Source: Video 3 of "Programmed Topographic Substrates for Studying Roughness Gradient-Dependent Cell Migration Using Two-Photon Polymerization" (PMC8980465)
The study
The authors make surfaces of programmed roughness (Rz) by two-photon polymerization, copy them by nanoimprinting into stiff polypropylene films, and film single MG63 human osteosarcoma cells on uniform or graded surfaces.

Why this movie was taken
It is the recording for a graded substrate, G40, whose roughness changes along the x-axis in 10 steps (stairs), each 40 µm wide, with Rz about 0.4 to 0.9 µm. The film is coated with SiO2 and fibronectin. Transmitted-light (phase) imaging of unlabelled cells, single panel; contrast is low because the patterned surface scatters light. Images were taken every 10 min for 15–18 h in the study; the span of this clip is not stated. No clock or scale bar is visible in the frames shown. Which side is rougher is not marked.

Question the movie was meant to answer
How do the position, shape and orientation of a single cell change over time on a surface with stepped roughness?

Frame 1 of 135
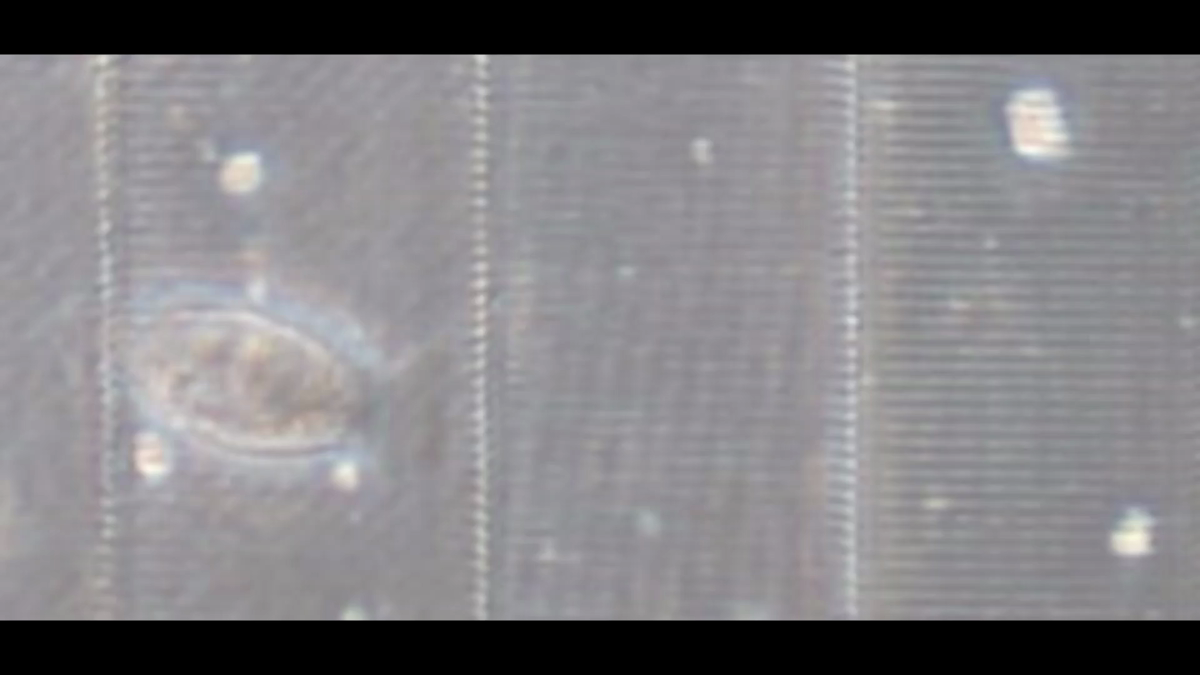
The system is a single MG63 osteosarcoma cell on stiff, fibronectin-coated polypropylene whose roughness changes in steps. In cells like this, integrins bind fibronectin and cluster into adhesions; actin polymerisation pushes a thin lamella outward, while myosin II pulls on the adhesions and retracts the rear. Since coating and bulk material should be the same throughout, the experiment asks whether topography alone, by changing where adhesions can form and how the membrane drapes over the ridges, biases the cell's position, shape and orientation. No marker reports adhesions or actin here, so these must be inferred from the cell's outline.

At the start the cell is compact and only partly spread. Its body is a thick, granular ellipse with a smooth, convex, bright-rimmed edge, as expected when cortical tension still outweighs adhesion and protrusion. Taking each step as 40 µm, the cell is about 25 µm long, so it fits within one step, one end almost touching a boundary. Its long axis lies roughly along the gradient, slightly tilted, but one frame cannot show whether the surface set that orientation. A faint grey area beyond the opposite end may be a thin lamella reaching toward the next step, though scatter from the pattern makes this uncertain. The cell may be newly attached and still spreading, or rounded up after contraction or before division.

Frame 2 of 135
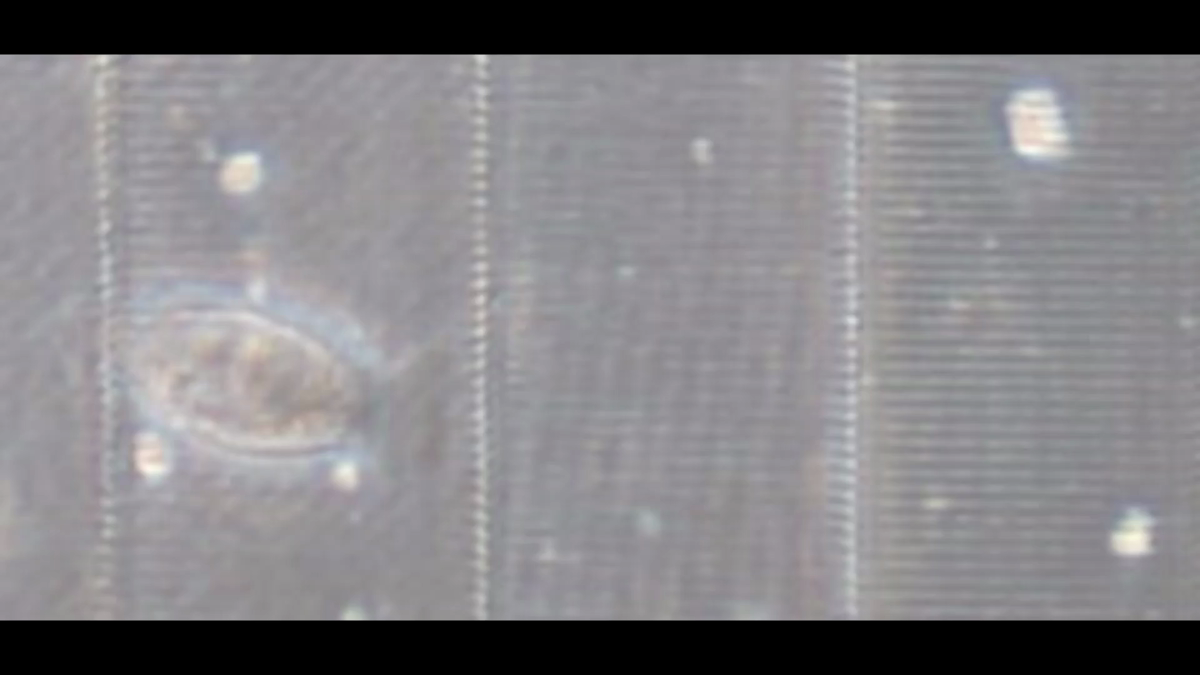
The cell did not visibly change: its outline, its tilt, its distance from the step boundary and even the arrangement of granules inside it are the same as before. That last point limits what can be concluded. In a living cell, organelles and vesicles are normally shuffled by motors and cytoplasmic flow within minutes, so granules that stay exactly in place suggest that little or no real time separates these two frames. They may be the same exposure repeated in the video, since 135 frames is more than 15–18 h at 10 min would give.

The stillness is therefore not evidence that the cell is firmly anchored or that the step edge is holding it. The faint grey area beyond the far end is also unchanged, so it remains undecided whether it is a lamella or scatter from the surface. Whether the cell is spreading or rounded up is likewise still open.

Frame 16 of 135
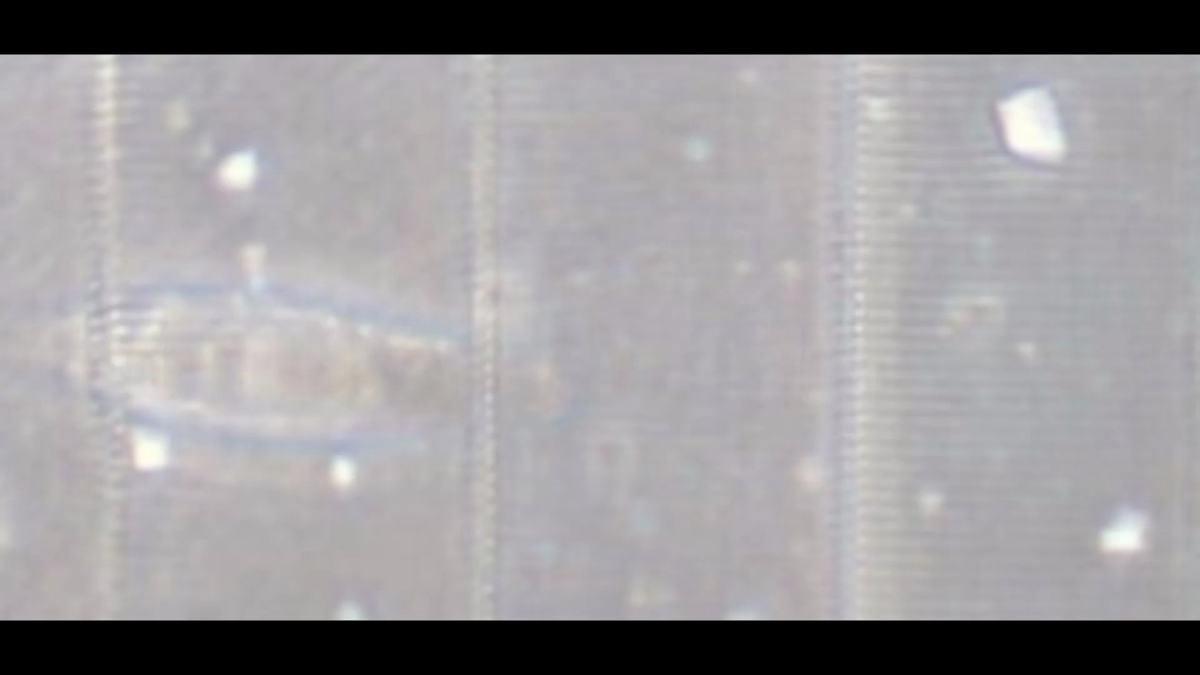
The cell has gone from compact to spread and polarised, stretching along the gradient axis. Its body now fills the roughly 40 µm step, and fainter ends appear to reach over both boundaries, by about 7 µm on one side and at least 10 µm on the other, where the end runs out of view. Its width has hardly changed, so this is elongation rather than even spreading. The halo along its sides is weaker and a pale oval, probably the nucleus, shows through, consistent with a flatter cell, although altered focus and brightness also lower the contrast.

Probably actin-driven protrusion at both ends is being held by new integrin adhesions, while actomyosin bundles keep the flanks taut and nearly parallel. The grey area beyond one end is now covered by cell, favouring a lamella there earlier, and spreading now looks likelier than rounding for division.

The step edges evidently do not stop protrusion. MG-63 cells align along micrometre-scale grooves on polystyrene (PMC5003369), but here the clearest surface texture under the cell runs obliquely, about 30–50° off the gradient, with along-axis lines mainly near the first boundary. The cell's alignment is therefore not simply following the visible lines, although fine ridges may be poorly resolved. The whole change appears in one jump between exposures, so its speed cannot be judged.

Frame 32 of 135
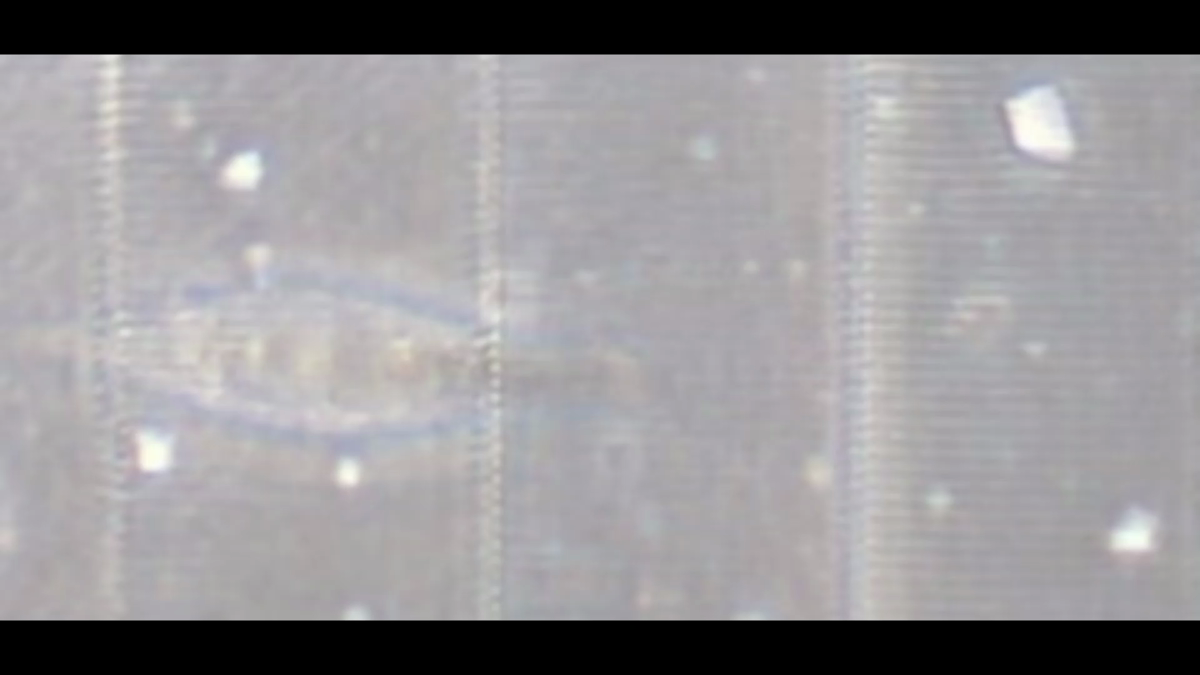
The cell has become a spindle and begun shifting along the gradient axis, toward the side where the surface lines look more distinct. Its broad body now tapers at both ends. On the advancing side, a narrow process reaches roughly 7 µm further into the next step (taking steps as 40 µm). At the opposite end the body has narrowed to a thin tail that still crosses its boundary, and the widest part of the cell has moved the same way as the advancing process.

Probably actin polymerisation extends the front while myosin II draws the flanks and rear inward, with remaining adhesions holding the tail. This is early directional bias rather than completed migration, because the body still lies mostly within its original step. The step edge again failed to block protrusion. The pale oval is no longer distinct, so nuclear movement cannot be followed.

The cell changes only in one jump after a long run of identical images, supporting the idea that each exposure is repeated, so the pauses are not resting phases.

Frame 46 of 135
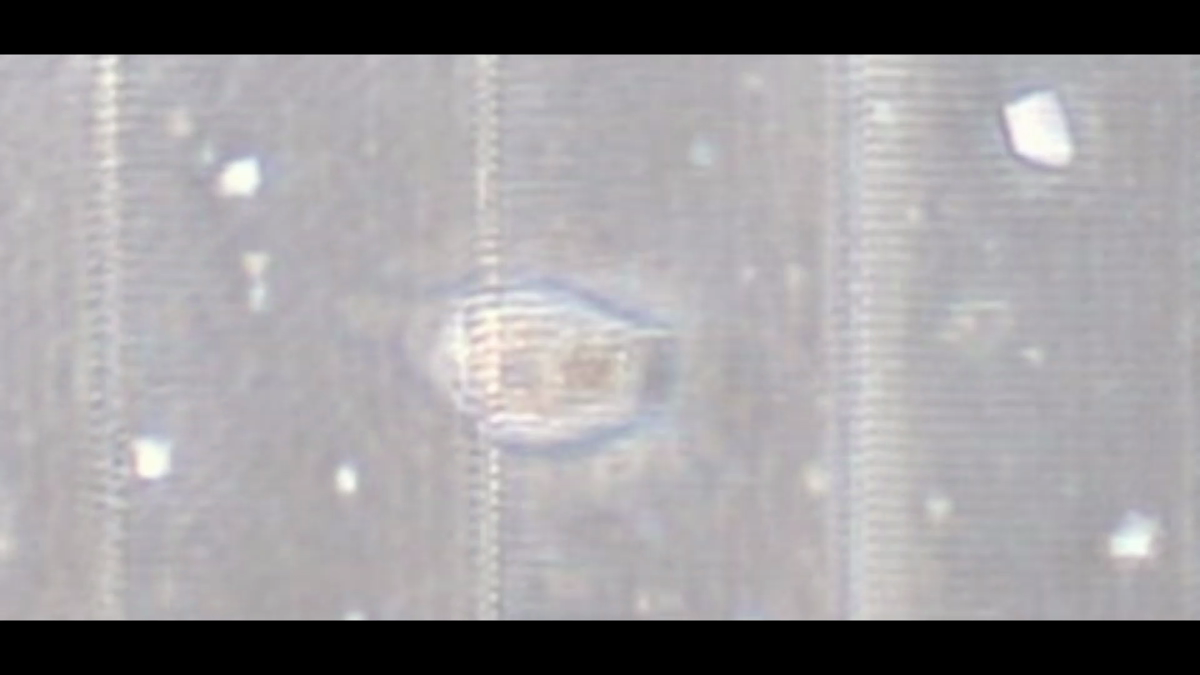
The cell has released its rear and pulled its body into the next step, turning early bias into real translocation. The thin tail is gone from the far boundary, and the rear has come forward by at least 30 µm, while the front has gained only about 3 µm (taking steps as 40 µm). The cell has therefore shortened to roughly 27 µm, with most of it now past the boundary that its narrow process had crossed earlier.

Probably the front adhesions held while rear adhesions gave way, letting myosin II and elastic tension pull the body forward. The brighter, more convex body suggests that it thickened as its spread area shrank. A faint wisp behind it may be a retraction fibre. Rounding toward division is possible, but would not by itself explain such one-sided displacement.

The boundary did not stop the cell body either. Movement follows the gradient axis although the texture of the step being left is mainly oblique, so those visible lines are not simply steering it. In the step being entered, fine lines along the axis are mixed with coarser bands across it, so a weaker guiding effect cannot be excluded.

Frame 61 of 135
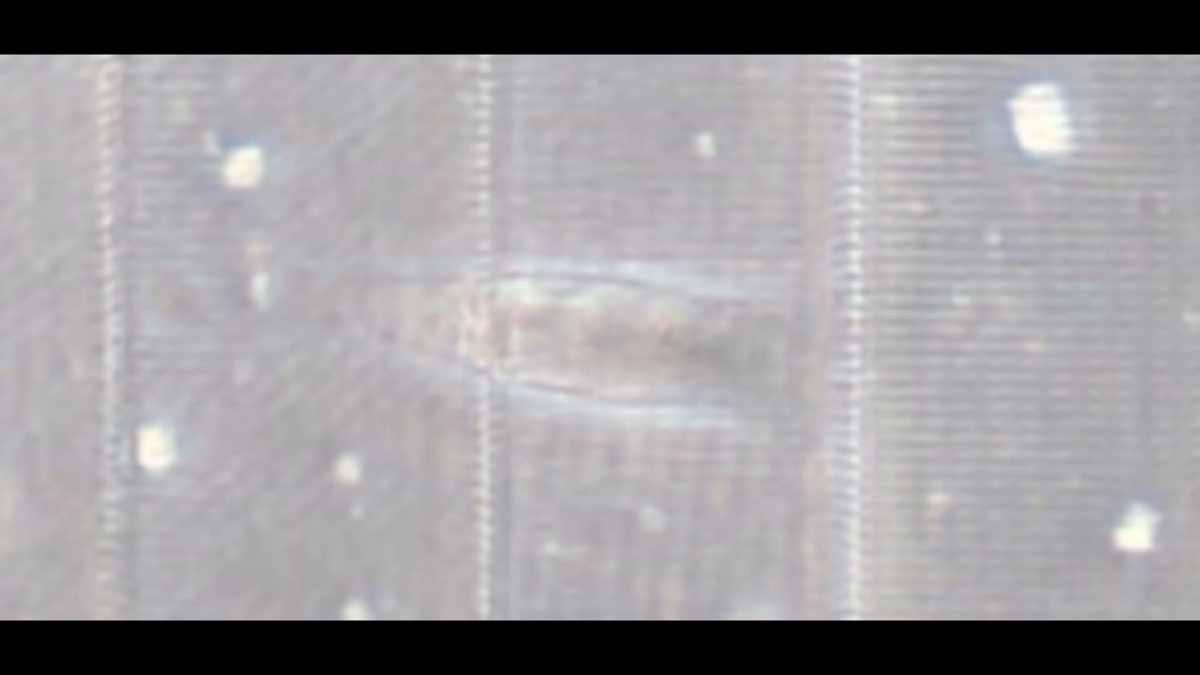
The cell has begun a second stretch along the gradient axis, so it seems to crawl by alternately extending and contracting. It has lengthened from about 27 to roughly 45 µm (taking steps as 40 µm). The front has gained about 12 µm and is now broad, ending several micrometres short of the next boundary. The tapered rear lies about 13 µm back inside the step it was leaving, roughly 5 µm further back than before. The granular body has shifted the same way as the front, so the bias persists.

Probably actin drives a wide lamella forward while the cell flattens again; the fainter body fits this, though focus has also changed. The tail lies where the wisp was seen, suggesting that the rear kept some attachment there and respread along it, so release was probably incomplete. Respreading as a single cell argues against division.

Whether the coming edge slows the front cannot be told yet. The long axis keeps to the gradient direction over two steps whose visible textures differ, oblique behind and mixed under the body, so the lines alone do not account for it.

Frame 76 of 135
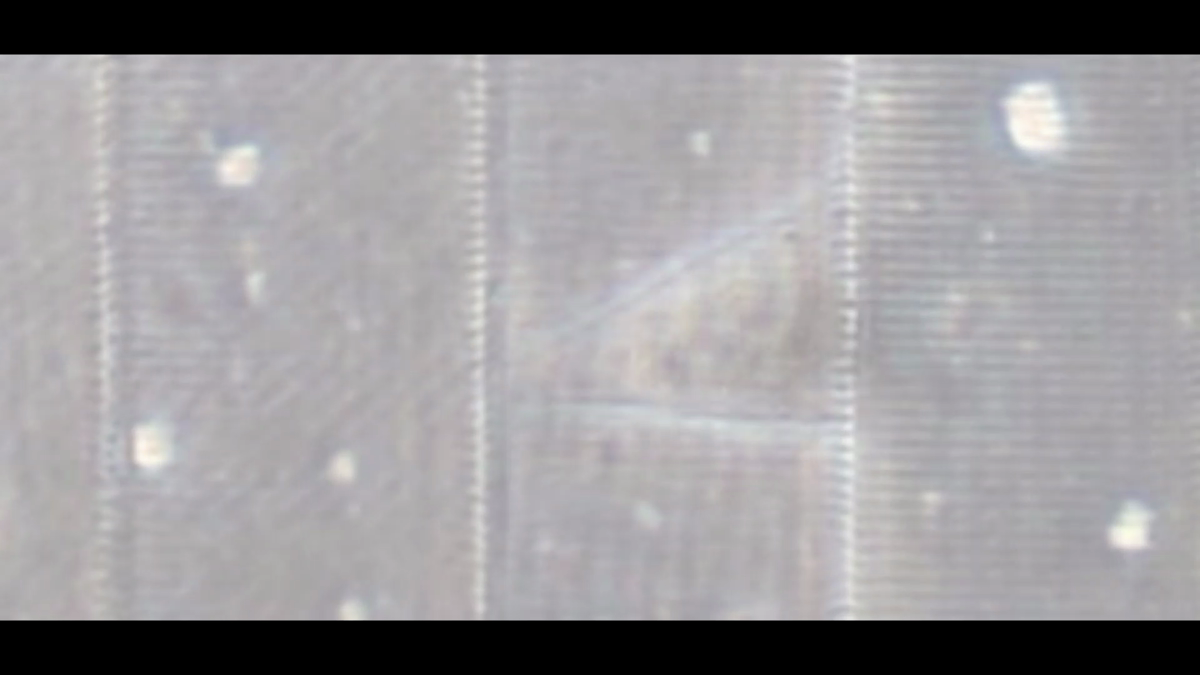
The cell has pulled its tail fully across the earlier boundary and turned its leading side into a broad fan against the next one. Its rear has advanced roughly 17–20 µm and its main front about 7 µm (taking steps as 40 µm), while the front has widened from about 14 to 25 µm or more. The granular body has moved forward too, so the directional bias persists through a second cycle of extension and rear retraction.

Probably branched actin spreads a lamella sideways as well as forward, while contractile bundles between adhesions at the front corners and the rear keep both flanks straight. The step edge may favour this lateral spread by slowing the front or offering adhesion sites, but crawling cells also fan out on flat surfaces. Darker patches up to roughly 10 µm beyond the edge, ahead of the fan and absent in the previous exposure, suggest that a thin lamella has already crossed. The edge therefore probably marks where the thicker front lies, not a complete stop.

One flank runs obliquely across the fine surface lines, so contact guidance is not strictly dictating the cell's shape.

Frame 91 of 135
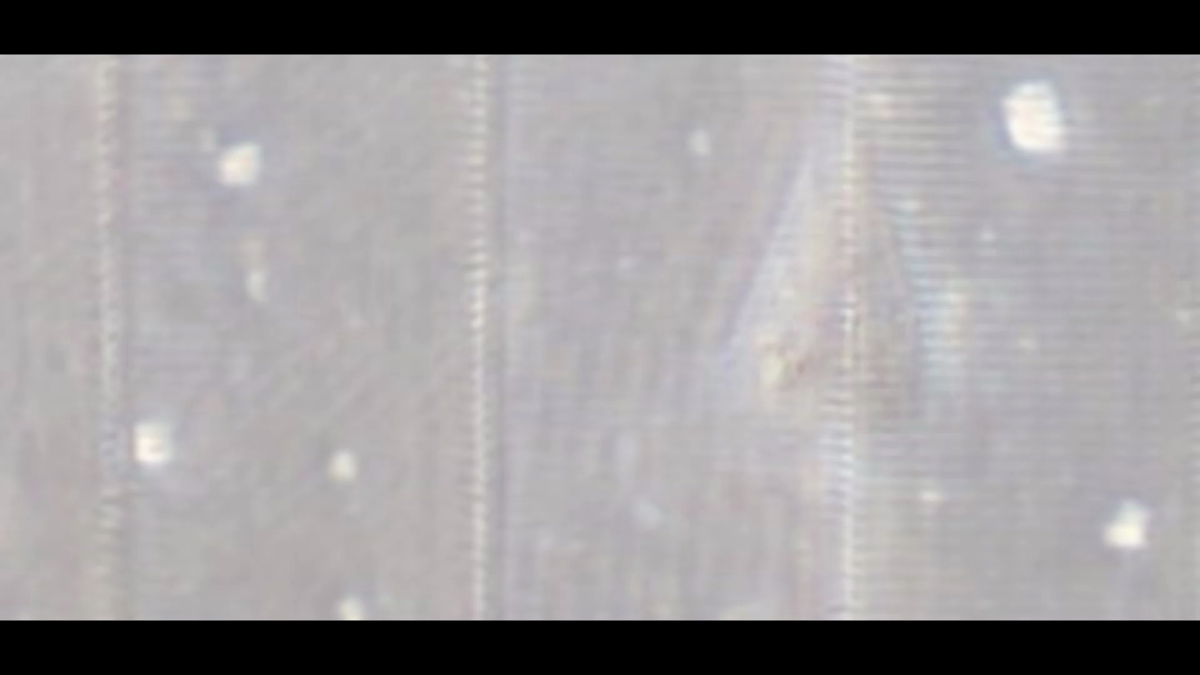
The cell has turned as well as crossed: it now straddles the second boundary, and its long axis has swung from along the gradient to nearly parallel with the step edge, about 80° off the gradient. The rear has come forward by roughly 20 µm, while one side reaches about 7 µm into the next step (taking steps as 40 µm). The edge therefore did not stop the front for good.

The cell is again a triangle. Its narrow apex lies near the former front corner at the edge, and its broad, ill-defined base faces along the edge. Probably the adhesion at that corner persisted while myosin II pulled in the old rear, and a new lamella is forming at the base. If so, the cell has repolarised, but one image cannot show its next direction.

The long axis crosses the strong lines of the step being entered, so those lines are not setting orientation. It does run parallel to the edge and to coarse bands in the step being left, either of which may be orienting the cell, although spontaneous turning is also common in crawling cells.

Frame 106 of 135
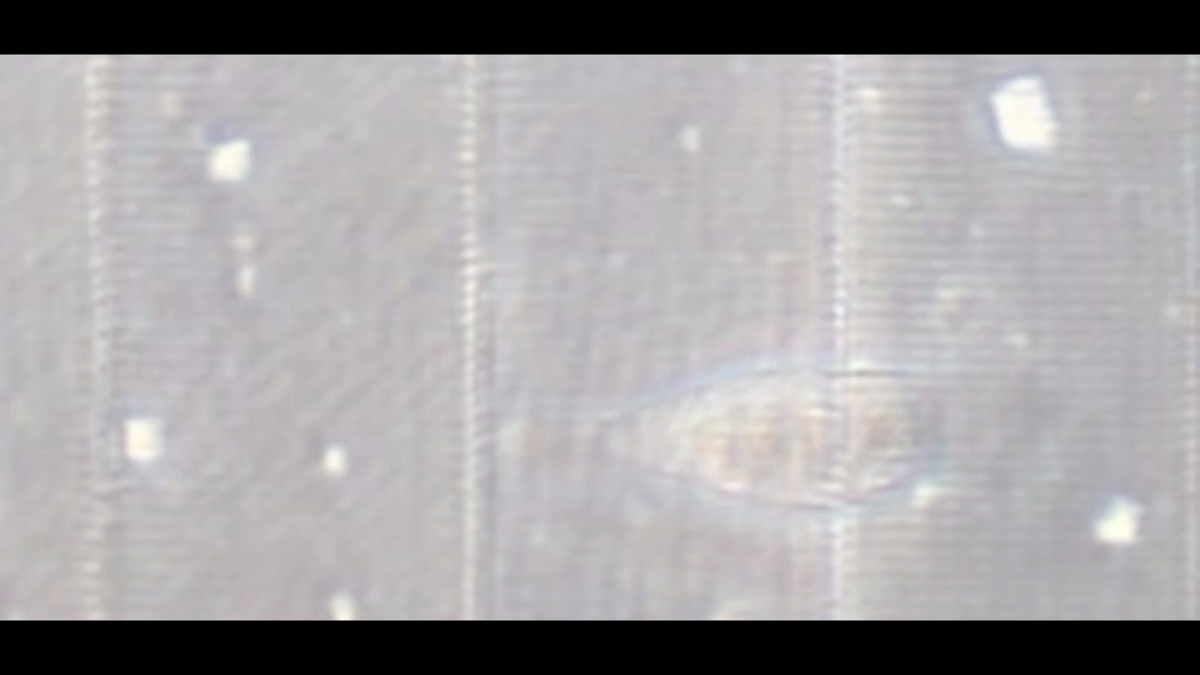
The cell has swung back to lie along the gradient axis, so its orientation parallel to the edge was transient. It has withdrawn the narrow apex by roughly 24 µm and shifted its body about 12 µm along the edge, toward the former broad base (taking steps as 40 µm). This supports the earlier idea of a new lamella there. Probably the apex adhesion gave way and myosin II drew that end in; the convex, granular body suggests thickening.

The cell still straddles the second boundary, with its blurred front perhaps 3–5 µm further into the new step, and a faint dark patch about 20 µm past the edge may be thin lamella ahead of it. In the opposite direction, a thin process now reaches back almost to the previous boundary, far behind where the rear lay. It is probably a new protrusion, though thin lamella could have gone unseen before. The cell may therefore be extending both ways, leaving forward bias uncertain, and one step edge does not appear to hold its orientation. The front part lies along the strong lines of the new step, which makes contact guidance plausible there, but the gradient shares that axis.

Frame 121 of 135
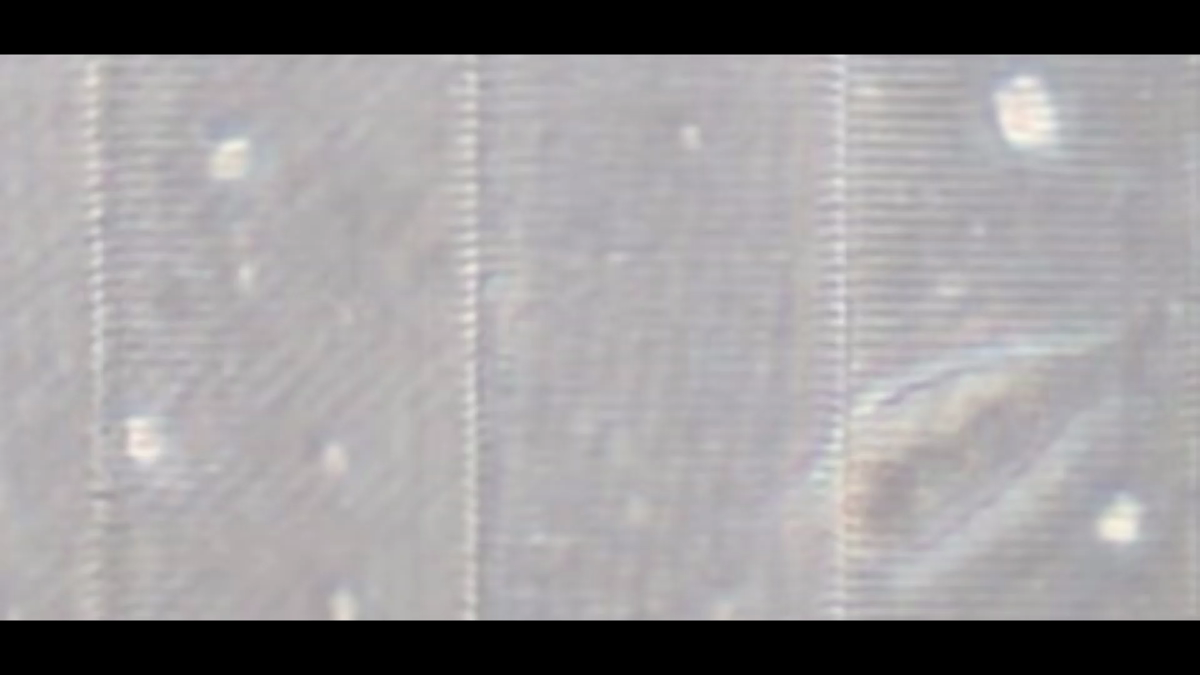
The cell has crossed most of the second boundary and stretched into the new step, so its directional bias has resumed. Its granular body now lies almost wholly beyond the edge, with only a faint rear margin still overlapping it. The thin process that reached back toward the previous boundary is gone, putting the rearmost end at least 30 µm further forward (taking steps as 40 µm). The earlier doubt about forward bias was thus probably a passing backward extension, or a tail not yet released.

The front now tapers to a narrow process close to the third boundary, perhaps 15–20 µm ahead of the last clear front. Probably actin extends this end while myosin II pulls in the rear as its adhesions fail. The less convex body suggests renewed flattening, though focus has changed too.

The long axis lies about 35° off the surface lines, where those lines look more distinct, so contact guidance is at most partial. Persistent crossing fits a response to the gradient, but one cell could do this by ordinary persistence.

